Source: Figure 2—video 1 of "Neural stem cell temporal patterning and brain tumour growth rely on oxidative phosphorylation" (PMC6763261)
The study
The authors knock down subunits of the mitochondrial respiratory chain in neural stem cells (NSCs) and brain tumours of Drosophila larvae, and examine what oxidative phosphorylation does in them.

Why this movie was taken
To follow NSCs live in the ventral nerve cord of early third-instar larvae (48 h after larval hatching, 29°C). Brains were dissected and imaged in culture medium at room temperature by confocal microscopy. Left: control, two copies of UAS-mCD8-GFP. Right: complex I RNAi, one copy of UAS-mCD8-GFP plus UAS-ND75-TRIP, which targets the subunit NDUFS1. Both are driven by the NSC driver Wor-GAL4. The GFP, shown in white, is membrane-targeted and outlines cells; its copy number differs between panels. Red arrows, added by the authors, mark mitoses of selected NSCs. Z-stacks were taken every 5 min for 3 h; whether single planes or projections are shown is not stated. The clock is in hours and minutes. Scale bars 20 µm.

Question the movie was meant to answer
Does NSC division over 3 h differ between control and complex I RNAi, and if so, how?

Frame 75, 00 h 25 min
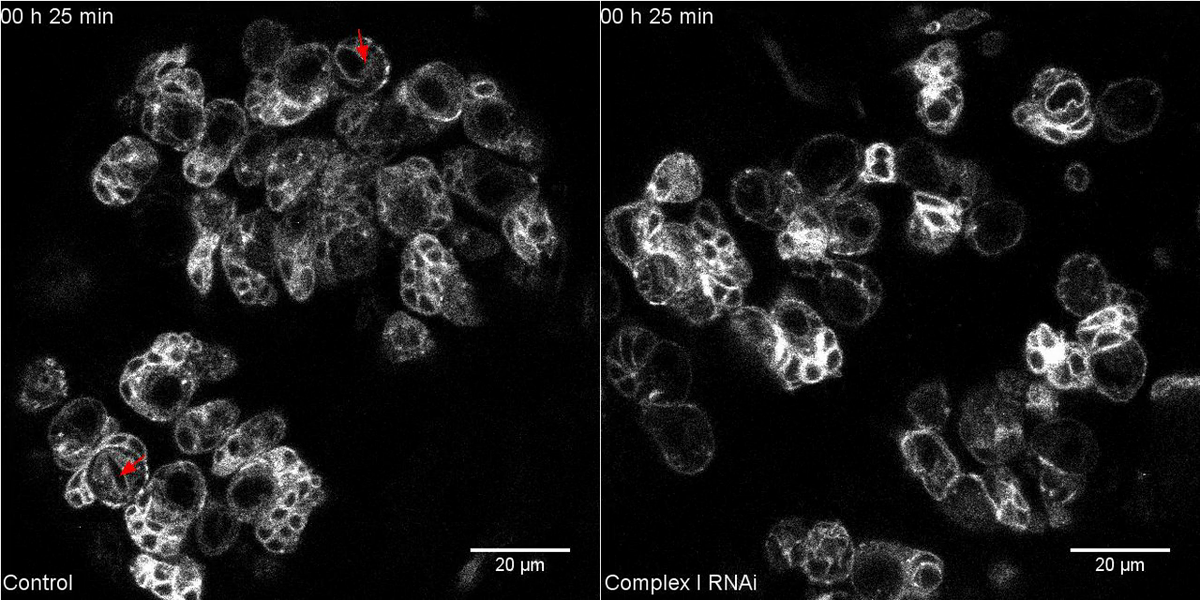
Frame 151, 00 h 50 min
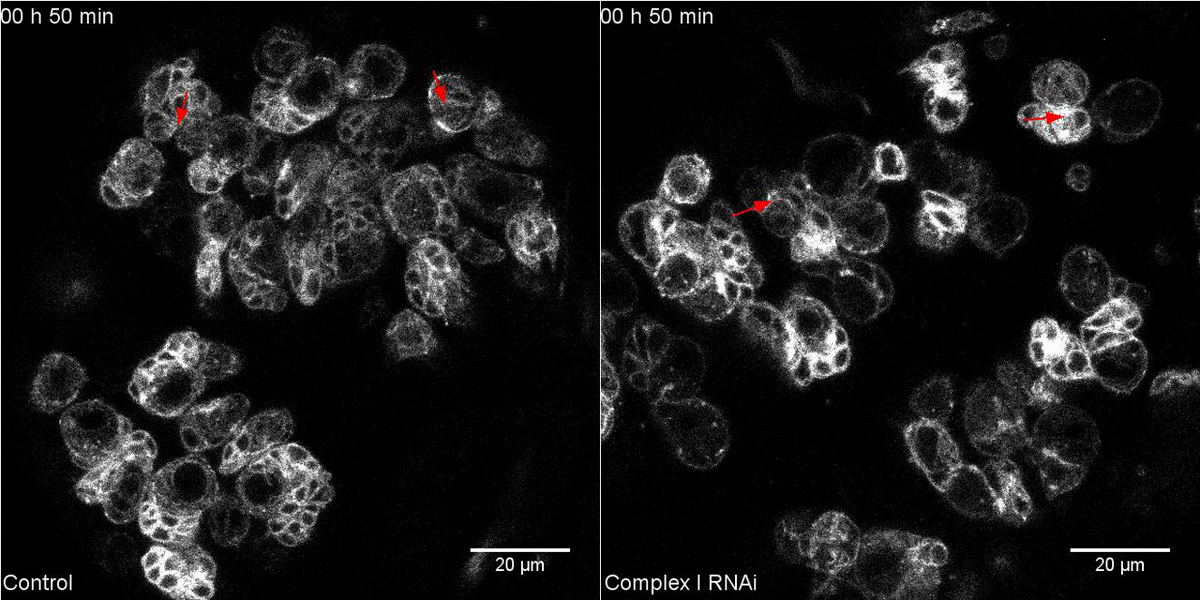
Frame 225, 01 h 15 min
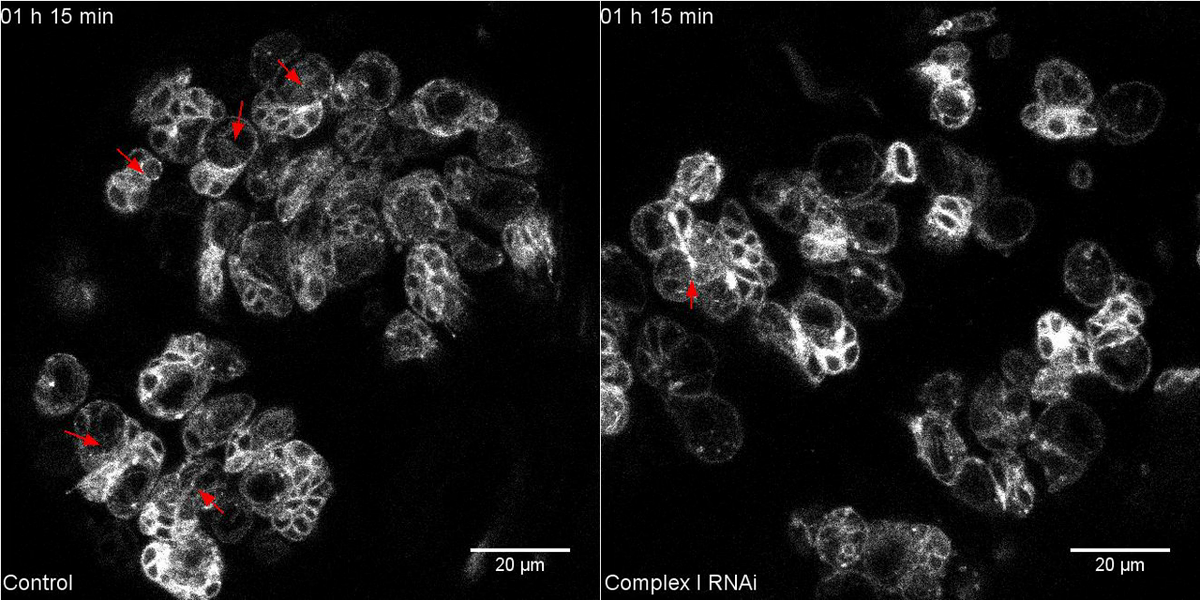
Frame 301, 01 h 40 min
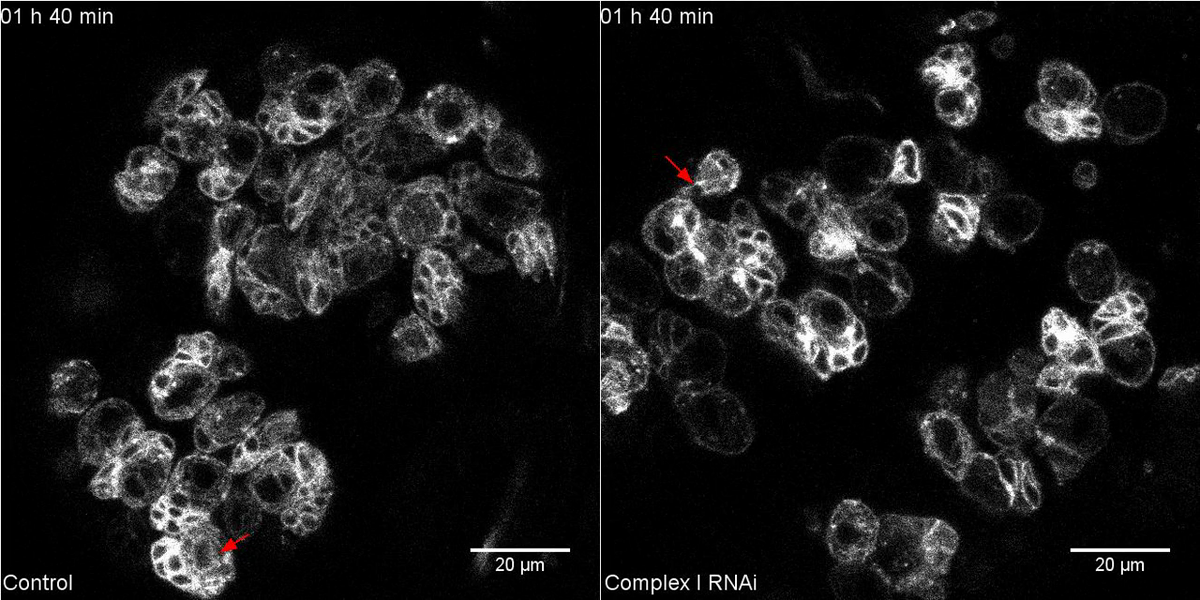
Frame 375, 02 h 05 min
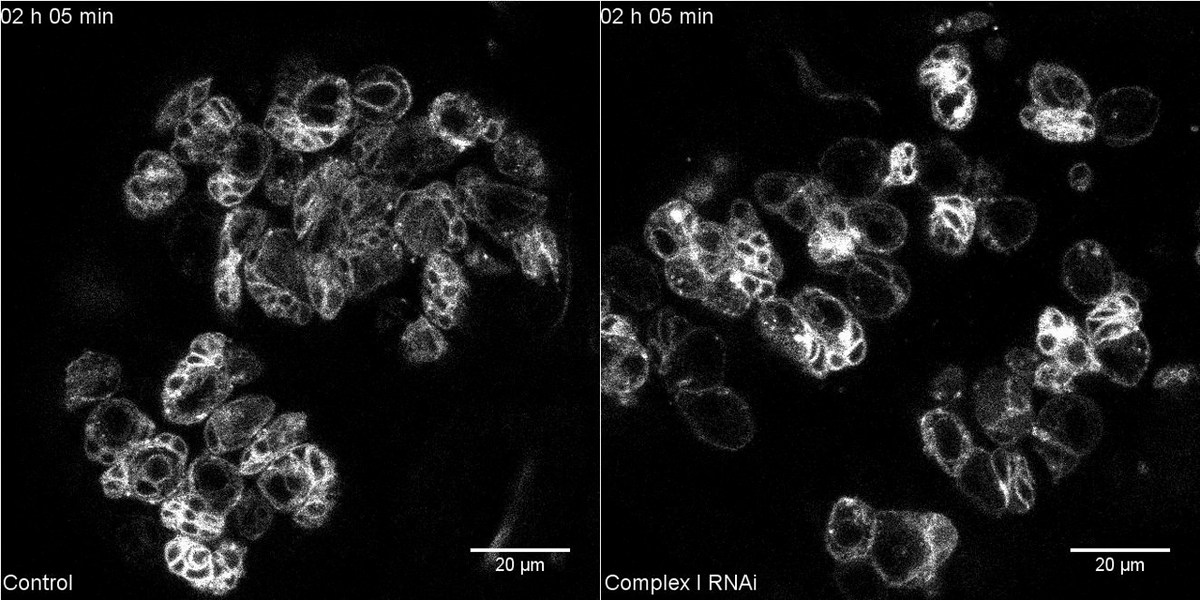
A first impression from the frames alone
Control cycle length may depend on when the cycle starts: about 60-65 min for early cycles, 90-115 min for later ones. Frames: the three control NSCs that divide in the first 10-15 min (two clear, one probable) return at about 1 h 5 min to 1 h 15 min. Those that first divide at 25-50 min return only after about 95-115 min. The outer NSC of the lower cluster lengthens its own cycle from about 60 to about 90 min. Its neighbour, which divided at 0 and 1 h 5 min, has not returned by 3 h. A mixture of fast and slow lineages would not lengthen both of these cells after a fast cycle, so inference favours a shared, progressive slowing ex vivo at room temperature, after rearing at 29°C. If so, the genotype difference is measured on a moving baseline, and complex I-depleted NSCs might be hit harder by culture than in vivo.

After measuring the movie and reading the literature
Control fly stem cells slow down during filming
In two filmed control fly brains the neural stem cells took longer to divide again, and longer to complete each division, as filming went on, so the mutant was compared with a drifting control; why they slow was not tested.

Not tested, first: why the cells slow, and whether complex I-depleted cells slow too. The files allow neither; no RNAi cell has two arrowed divisions, and light and medium were not varied.

Neural stem cells of the fly larva divide every hour or two. The first reader noticed that control cells dividing early came back after about an hour, while later cycles were longer. The pixels show this. The outer cell of the lower cluster divides at about 10, 70 and 160 min. Its neighbour divides at about 5 and 70 and not again by 180; two more cells behave alike, one of them less clear. Cells starting at 32-47 min took 98-117. Of early starters 4 of 5 returned within 100 min, against 1 of 4 and 1 of 5 later. This movie alone is weak: without its less certain events the trend is not significant (p=0.21).

The second movie, an older brain, carries the case. There 8 of 9 early cycles finished within 100 min, but 0 of 11 and 0 of 11 later ones. Counting three ambiguous rings as divisions leaves 1 of 11 and 1 of 11. Simulations of a short window or of mixed fast and slow cells give no such slope.

A second clock agrees. The marker outlines a sharp ring in mitosis, and the time from ring to cleavage grew in 7 of 7 paired cells of video 2, with times hidden but arrows visible, and in 3 of 3 paired cells here, unblinded. One early mitosis was already slow. Slower mitosis in the same cell argues against fixed lineages and for a general slowing.

Cause is inference. Cooling precedes the clock. The stated medium has serum but no insulin or larval extract. Brains given both, with low light, kept dividing steadily for 22 h (PMC7237217); in human cells strong light makes later mitoses longer (PMC10620154). What is new is only the early onset in these two control brains.

The suggestion that depleted cells suffer more is not supported: arrowed divisions between halves go 22 to 5 in control and 3 to 5 in RNAi in video 2, with no such difference in the main movie.

The paper does not discuss the drift in the passages read, yet Figure 2g shows it: 0h10, 1h15, 2h40. Its genotype effect also rests on fixed-tissue pH3 and EdU, untouched here. The use of this finding is as a caution: compare genotypes at matched times.

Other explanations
1. Fixed fast and slow lineages (8% as sole cause). For: more than twofold variation between neuroblasts is published, and three early dividers in all did not return. Against: 7 of 7 fast cells lengthen, and mitosis lengthens within the same cell.
2. Window censoring or regression to the mean (5%). For: 180 min only; picking fast cells predicts slower next cycles. Against: simulations give no slope, and it does not predict longer mitosis.
3. Focus loss or missed unmarked divisions (7%). For: single sections, up to 46 px drift, unmarked divisions found, three ambiguous rings. Against: the worst-case recount keeps the trend.
4. Cooling from 29°C (10% as main cause). Against: it happens before the clock starts and should give a constant rate; brains at 21°C kept about 90-min cycles.
5. Developmental slowing (2%). Against: seen at two ages and within 2 h.
6. RNAi cells hit harder by culture (reader's suggestion): not supported, not tested at cell level. Arrowed divisions before/after 90 min: video 2 control 22/5, RNAi 3/5 (Fisher p=0.027, post hoc); main movie 14/5 and 5/1 (p=1).

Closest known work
Nearest: PMC7237217 (CytoCensus; passages opened): explanted larval brains at 21°C with insulin and larval lysate at 10% of normal light; no significant fall in neuroblast division rate over 22 h, constant period per cell, more than twofold variation between cells, lengthening by 48 h. Same tissue type, opposite result within 3 h; what is left as new is an early slowing in a simpler medium, in two control brains.
PMC10620154 (passages opened): human RPE1 cells; mitosis lengthens with time since imaging began under strong light. Same mitotic trend, other organism, cause tested there.
PMC3832664 (passages opened): dissociated neuroblasts with insulin and ecdysone; cycles 1.3-1.6 h, increasingly variable over 24 h, so only 10 h used.
PMC7576353 (passages opened): reviews conflicting reports on whether fat body is vital to maintain neuroblast divisions ex vivo.

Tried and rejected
Splicing, bleaching and saturation, and windowing or heterogeneity nulls do not explain the trend. Against the reading: completed intervals alone are not significant in either movie (Spearman about 0.6, p=0.11 and 0.13); strict main-movie fit p=0.21; main-movie fall in arrowed divisions p=0.10 with 13:5 and arrows mark selected cells; three early dividers not returning; one early slow mitosis. 'No return after 50 min' in video 2 was narrowed after a recount found three ambiguous rings. Two nuclei in one outline after some control divisions hint at failed cytokinesis but single sections cannot settle it. The RNAi panel was looked at but not tracked.

